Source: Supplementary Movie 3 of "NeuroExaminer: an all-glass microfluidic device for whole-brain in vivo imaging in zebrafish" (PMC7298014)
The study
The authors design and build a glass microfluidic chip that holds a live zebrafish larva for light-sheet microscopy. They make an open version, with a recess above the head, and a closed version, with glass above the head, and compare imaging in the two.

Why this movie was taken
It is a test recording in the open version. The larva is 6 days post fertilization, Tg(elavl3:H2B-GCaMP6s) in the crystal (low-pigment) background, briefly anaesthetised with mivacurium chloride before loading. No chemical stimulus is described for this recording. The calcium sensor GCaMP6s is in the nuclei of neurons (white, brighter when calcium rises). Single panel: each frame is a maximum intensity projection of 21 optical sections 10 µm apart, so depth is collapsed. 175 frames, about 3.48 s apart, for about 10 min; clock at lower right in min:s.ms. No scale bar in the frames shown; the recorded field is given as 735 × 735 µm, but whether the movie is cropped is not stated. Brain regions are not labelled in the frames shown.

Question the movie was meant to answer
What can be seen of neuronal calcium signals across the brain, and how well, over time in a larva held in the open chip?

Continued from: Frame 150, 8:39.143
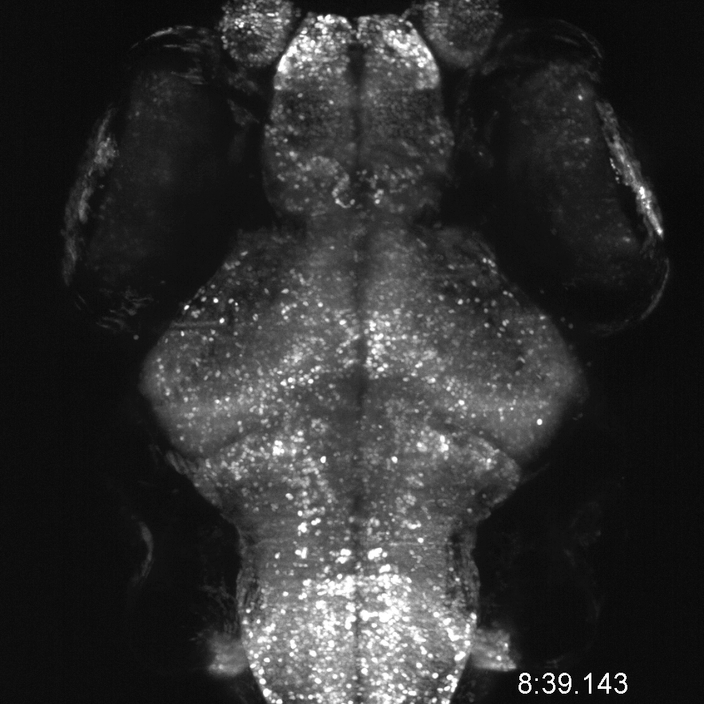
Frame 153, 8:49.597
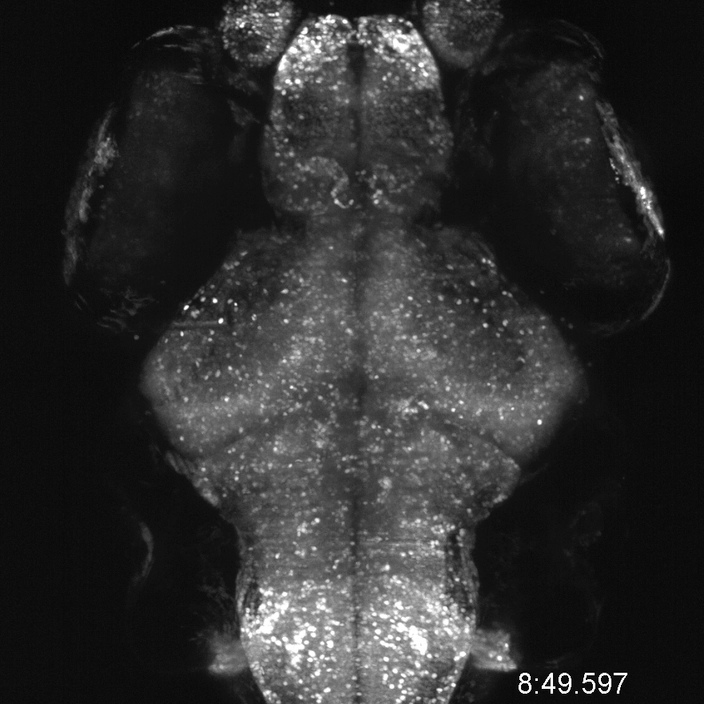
The second hindbrain-wide burst peaks and shuts down within about 10 s, and a different caudal hindbrain population is left bright. At 8:42 medial midbrain or tectal neurons and the paired clusters at the front of the caudal hindbrain are still strong. Both drop sharply by 8:46 along with the cerebellar groups, while the left rostral hindbrain nuclei fade in place through 8:49. Recruitment was staged, but the decline is nearly simultaneous, as if a shared drive had ended, perhaps a swim or struggle command.

By 8:49 the medial caudal hindbrain has dimmed, and dense groups farther lateral stand out on both sides. They genuinely brighten from 8:42 to 8:49, across several sections, so they are not merely unmasked by the fading of their neighbours. They are probably neurons recruited as the attempt ends. The paired bands at 1:23 rose in a similar pattern as the tissue between them dimmed. A small group near the right tectal-cerebellar border also rises while the burst falls and behaves alike. The hindbrain shifts about 2 µm in depth between 8:42 and 8:49, the largest quick movement so far but far less than the spacing between sections.

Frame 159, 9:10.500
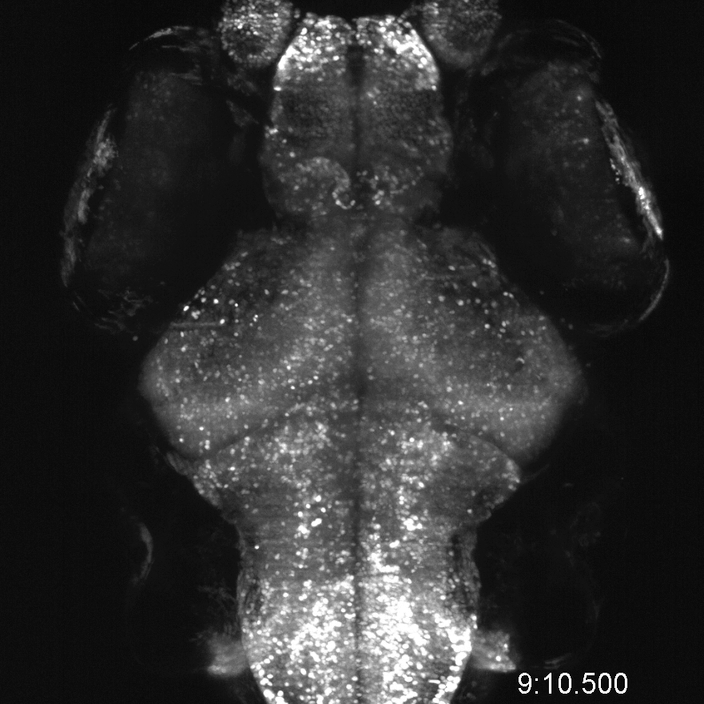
A third hindbrain-wide burst breaks out after about 20 s of relative quiet, and again a small rostral group leads. Through 9:03 the lateral caudal hindbrain groups and the cluster near the right tectal-cerebellar border fade gradually in place, as neurons recruited at the end of the last attempt would when they fall silent and clear calcium. At 9:07 only a few nuclei left of the rostral midline flare. By 9:10 they have neighbours on both sides, joined by cerebellar neurons, a cluster right of the midline at the front of the caudal hindbrain, and the caudal hindbrain itself, strongest on the right.

Early activity in this rostral region also preceded the bursts at 7:53 and 8:39, so its cells may help trigger a swim or struggle command. However, the same group flared every 20 to 35 s between about 3:50 and 7:45 without any hindbrain-wide burst, so the order could partly be coincidence, and sampling every 3.5 s cannot show cause. The deep medial midbrain cells active in the two earlier bursts stay silent. The forebrain steps about 2 µm sideways and a dark gap along the right hindbrain edge narrows, so some movement accompanies the burst, but the anterolateral tectum keeps its pattern.

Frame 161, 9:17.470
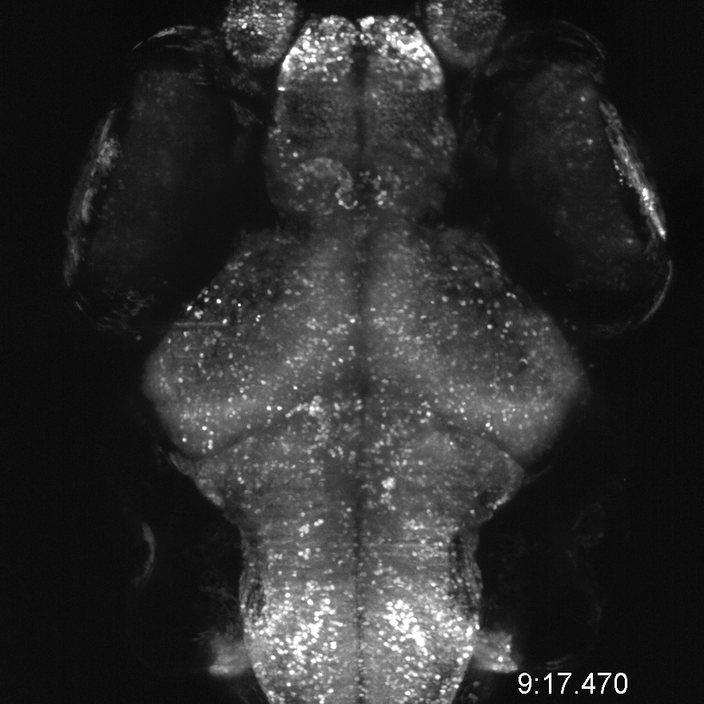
The third hindbrain-wide burst ends within about 7 s, shorter than the second and without clear medial midbrain recruitment. Left rostral hindbrain nuclei, the cluster right of the midline and much of the caudal hindbrain dim in place through 9:14 to 9:17, as expected when firing stops and calcium clears. Groups on both sides of the caudal hindbrain stay bright, from continued firing or calcium not yet cleared.

The cerebellar region follows the same course. Its neurons lose about half their added brightness with each 3.5 s sample, in the same optical sections, so calcium clearance can account for the fall. As they dim, an arc of nuclei at the left tectal-cerebellar border and a compact group right of the midline rise to a peak at 9:14 and then fade slowly, past 9:17. Similar border cells came on late in the two earlier bursts, so these are probably neurons recruited as an attempt ends. A dark patch left of the midline shows again once its neighbours are dim.

The head springs back sideways by about 2.5 µm at 9:14 and the hindbrain shifts 1 to 2 µm in depth. Movement recurring with bursts suggests real swim attempts through incomplete paralysis, though this remains a guess.

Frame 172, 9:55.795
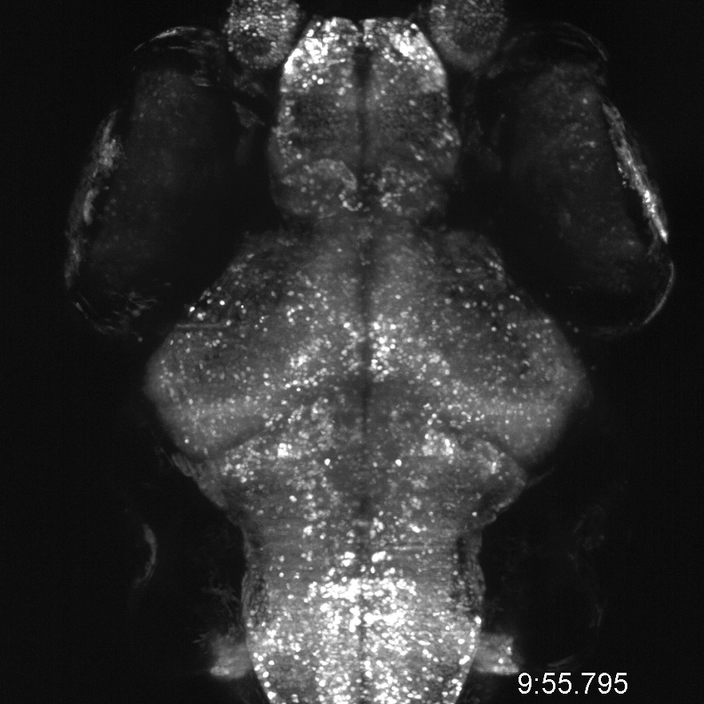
A fourth hindbrain-wide burst erupts after more than 20 s of quiet, reaching farther across the brain than the third. Until 9:38, the paired caudal hindbrain groups dim slowly, as expected when firing stops and calcium clears. Left rostral hindbrain nuclei then flare by 9:41 and are still active at 9:48, joined by a few cells just right of the midline at the front of the caudal hindbrain. By 9:55 neurons there are intensely bright on both sides, with the cerebellum and medial midbrain or tectum also recruited.

The rostral group leads again, though its flares at 8:21 and 8:25, and many earlier ones, did not promptly start a burst, so its activity is probably not sufficient. Cerebellar clusters, back by 9:24, brighten in place. The four bursts have come 30 to 50 s apart, perhaps repeated struggle attempts.

More telencephalic nuclei also appear, perhaps through arousal. However, the forebrain has risen about 3 µm more since 9:17 and the head shifts slightly sideways, so some of these cells, and the changes in the habenular rims and anterolateral tectum, were probably brought about by exchange.

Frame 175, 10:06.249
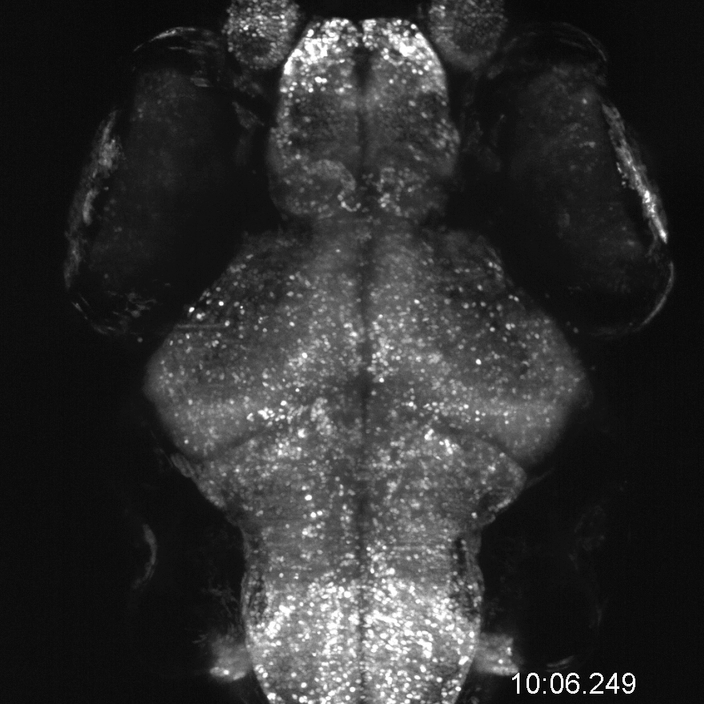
The fourth hindbrain-wide burst peaks and begins to collapse, with activity handed to different neurons as it ends. By 9:59 medial caudal hindbrain, rostral hindbrain, cerebellar and medial midbrain or tectal neurons are all brighter in place. By 10:02 the cerebellum is already dimming, while the midbrain and caudal bands remain strong; both fall by 10:06, the midbrain cells by about a third, consistent with a shared drive ending and calcium clearing. They are still well above rest when the recording stops.

The lateral caudal hindbrain groups, clearest on the left, emerge by 10:02 while the medial bands still blaze, then keep brightening as those dim. This repeats the sequence at 8:49 and favours late recruitment over simple unmasking, perhaps as a swim or struggle attempt ends. Nuclei along the tectal-cerebellar border likewise light up during the burst, strongest on the left, and outlast it, as at 9:14. The brain outline and habenular rims are nearly steady, so movement contributes little, but no motor output confirms an attempt.

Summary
Nearly all neurons carry nuclear GCaMP6s; firing admits calcium, which brightens the nucleus, and clearance dims it over seconds. At the start, tectal and probable left habenular neurons brightened within about 10 s and the retinas over about 20 s; all then faded over minutes, perhaps adapting to the light sheet. Medial midbrain clusters, bright at 0:00, were much weaker by 1:41. At 1:23 paired caudal hindbrain bands lit up as the tissue between them dimmed, and they stayed bright past 2:12. From about 3:00 to 7:50, changing groups of pallial neurons turned on and off, and rostral hindbrain groups flared about every 20 to 35 s, their two sides overlapping more than alternating. Four broad hindbrain bursts then peaked near 8:00, 8:42, 9:10 and 9:59, all reaching the cerebellar region and three the deep medial midbrain. They resemble swim or struggle commands, but no motor output was recorded. The nose also tipped slowly upward: over ten minutes the forebrain rose about 30 µm and the caudal hindbrain under 10 µm, mostly after 5:30, so slow changes in the forebrain are partly exchange of cells. The bursts themselves moved the brain by only about 1 to 2 µm in depth and are mainly firing.

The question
The movie answers this partly. Single neuronal nuclei can be seen from the olfactory organs to the caudal hindbrain on both sides (0:00, 7:50, 10:06), and nuclei remain visible in these regions for the full ten minutes, though not always the same ones. Slow, coordinated activity is clear: hindbrain neurons light up in place and then fade around 8:39 to 8:49 and 9:55 to 10:06, and deep midbrain cells lose about half their added brightness in 3.5 s when a burst ends. The limits are also clear. Individual spikes and the order of recruitment within 3.5 s cannot be read, and collapsed depth hides which layer is active; the authors' section-by-section version was needed to separate firing from movement. Retinal signals are weak. The closed-chip larva shows the same early rise in retinas and tectum, but different fish and different activity make it no test of the designs, and nothing here confirms what drives the activity.

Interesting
Rostral hindbrain neurons were active before or at the start of the late bursts (7:50, 8:35, 9:07, 9:41). They may help trigger a motor command, but they also flared many times without a burst (for example 4:21, 6:26, 8:21), so the order could be coincidence. The head tended to step sideways when these cells were active, most clearly at 6:26, which suggests real movement attempts. Confidence is moderate for the sequence and low for cause. Faster volumetric imaging with motor nerve recording, then ablation or optogenetic activation of these cells, would test it.

Lateral caudal hindbrain neurons rose as medial activity collapsed (8:46 to 8:49, 10:02 to 10:06), and paired bands in similar places rose at 1:23 and outlasted the first burst at 8:11. They brighten in place, so this is late recruitment and not unmasking. They may help end an attempt, or carry feedback or arousal signals. Confidence is good for the pattern and low for its role. Transmitter markers and silencing during bursts would help.

Tectal activity peaked by about 0:07 and fell over the first minutes. Adaptation to the light sheet is a guess; bleaching competes, whereas depth drift was only a few micrometres then. Repeated light onsets, sighted versus eyeless larvae, infrared two-photon excitation and a calcium-insensitive nuclear reference would separate these explanations.

